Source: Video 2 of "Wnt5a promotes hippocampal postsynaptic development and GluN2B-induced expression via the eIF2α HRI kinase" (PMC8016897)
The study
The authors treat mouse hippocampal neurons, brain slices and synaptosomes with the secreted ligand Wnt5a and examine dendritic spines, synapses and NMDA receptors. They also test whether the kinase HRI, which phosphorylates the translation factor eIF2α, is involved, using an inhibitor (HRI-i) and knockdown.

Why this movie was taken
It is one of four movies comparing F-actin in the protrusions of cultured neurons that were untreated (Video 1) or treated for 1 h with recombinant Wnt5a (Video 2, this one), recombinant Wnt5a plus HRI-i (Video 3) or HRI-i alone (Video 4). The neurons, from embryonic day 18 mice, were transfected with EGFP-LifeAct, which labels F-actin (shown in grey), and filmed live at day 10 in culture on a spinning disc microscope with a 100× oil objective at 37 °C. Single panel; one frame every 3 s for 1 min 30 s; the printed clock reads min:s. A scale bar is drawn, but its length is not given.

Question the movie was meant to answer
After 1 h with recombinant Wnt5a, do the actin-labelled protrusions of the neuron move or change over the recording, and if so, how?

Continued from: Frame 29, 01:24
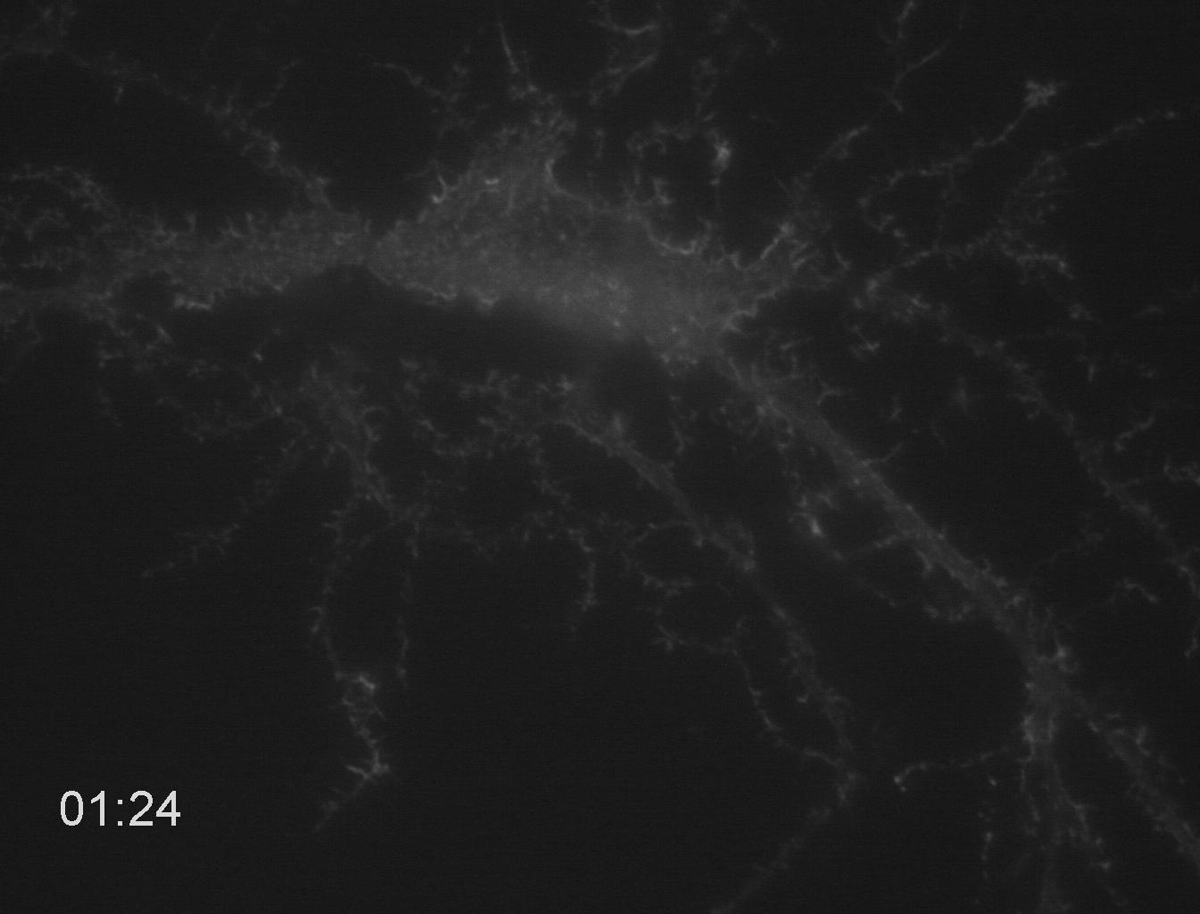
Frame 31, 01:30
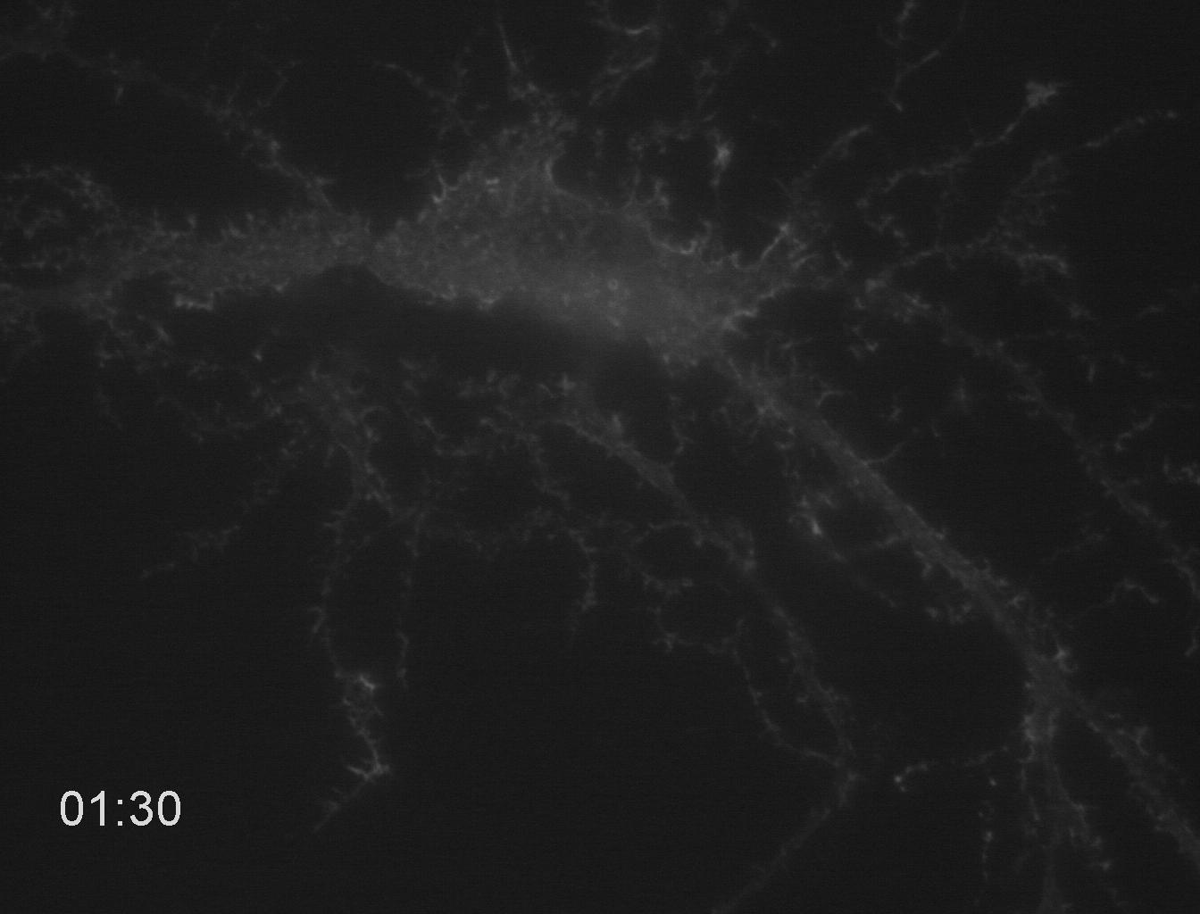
The neuron ends the recording still motile at its protrusions and stable in its dendrites. In these last 6 s the changes are small: the spike on the thick dendrite stays upright, the side prong on the tapering branch stays out, and the star-shaped branch end remains rounded with short points. The compact body that formed from the hooked protrusion also persists.

On the soma, the small actin ring is still discernible at its original place, so it lasts the whole recording, and the curved edge beside it does too.

Taken together, about 23% of the protrusion area outlined by F-actin late in the movie was not outlined at the start, and a similar share of the first outline has been vacated. One filopodium grew and then withdrew, one new side prong extended, a forked protrusion condensed and an outer process lost its distal F-actin. So the net balance is near zero but the motility is not: protrusions explore by repeated growth, retraction and bending on a fixed arbor. Filament assembly matched by disassembly is the likeliest basis. No spine head clearly forms in 90 s, and the movie alone cannot say whether Wnt5a or HRI sets this pace.

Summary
This day-10 hippocampal neuron carries an arbor dense with bent, forked, filopodium-like protrusions rich in F-actin, few with a clear spine head. After an hour of Wnt5a its dendritic shafts and most protrusion bases stay anchored, but the protrusions themselves keep moving for all 90 s. In each 12 s, about 6% of the area outlined by F-actin is newly occupied and about 6% is vacated; by the end nearly a quarter has changed. Growth and loss are balanced, so the arbor looks alike at first glance at 00:00 and 01:30.

The events are local. A new side filopodium extends from the tapering branch, distinct by 00:48. A filopodium on a star-shaped branch end grows until about 00:42 and then retracts. A forked protrusion beside the thick dendrite condenses into one compact body between about 00:30 and 00:48. A fine process that leaves the field loses its distal F-actin as a bead moves inward. LifeAct fades throughout by bleaching, but drift and focus are steady and do not explain these changes. Polymerisation at tips matched by disassembly is the likeliest basis.

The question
Yes: the protrusions extend, retract, bend and condense, continuously and without a wave of net outgrowth, collapse or spine-head formation. Compare the tapering branch at 00:24, 00:48 and 01:12, and the star-shaped branch end at 00:36 and 01:24. If the scale bar is 10 µm, single tips move by about 0.2 to 0.8 µm.

The companion recordings are much stiller. Comparing the fine F-actin pattern outside the soma in frames 90 s apart, the correlation is 0.68 here, 0.99 in the untreated neuron, 0.92 with Wnt5a plus HRI-i and 0.96 with HRI-i alone, although frames 3 s apart correlate at 0.97 or more in all four. That is what Wnt5a raising protrusion motility, with HRI needed for much of it, would look like. It remains an association: each movie shows one neuron, and the four differ in shape, brightness and sharpness. Nothing here reports HRI or eIF2α activity.

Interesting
1. Motility without net growth is what a search for axon partners needs. Wnt5a acts through ROR2 and calcium in neurons (PMC10654037), and that could speed the actin cycle. I am confident in the motility, moderately in its link to Wnt5a. Tip tracking in many neurons, before and after Wnt5a in the same cell, would test it.

2. The untreated neuron is surprisingly still. In day-11 mouse cortical neurons with LifeAct elsewhere, only about 30% of dendritic filopodia in a control group counted as non-motile over 5 min (PMC9998662). The untreated cell could be quieter because it lacks Wnt5a, or because of its health, its expression level or a haze that hides fine tips. I am unsure which; more untreated cells at matched brightness would tell.

3. A small F-actin ring on the soma lasts all 90 s in one place while nearby tips change. It might surround an invagination or vesicle. I am confident that it persists and unsure what it is. Membrane dye, clathrin or macropinocytosis cargo, and photobleaching its actin, would test this.

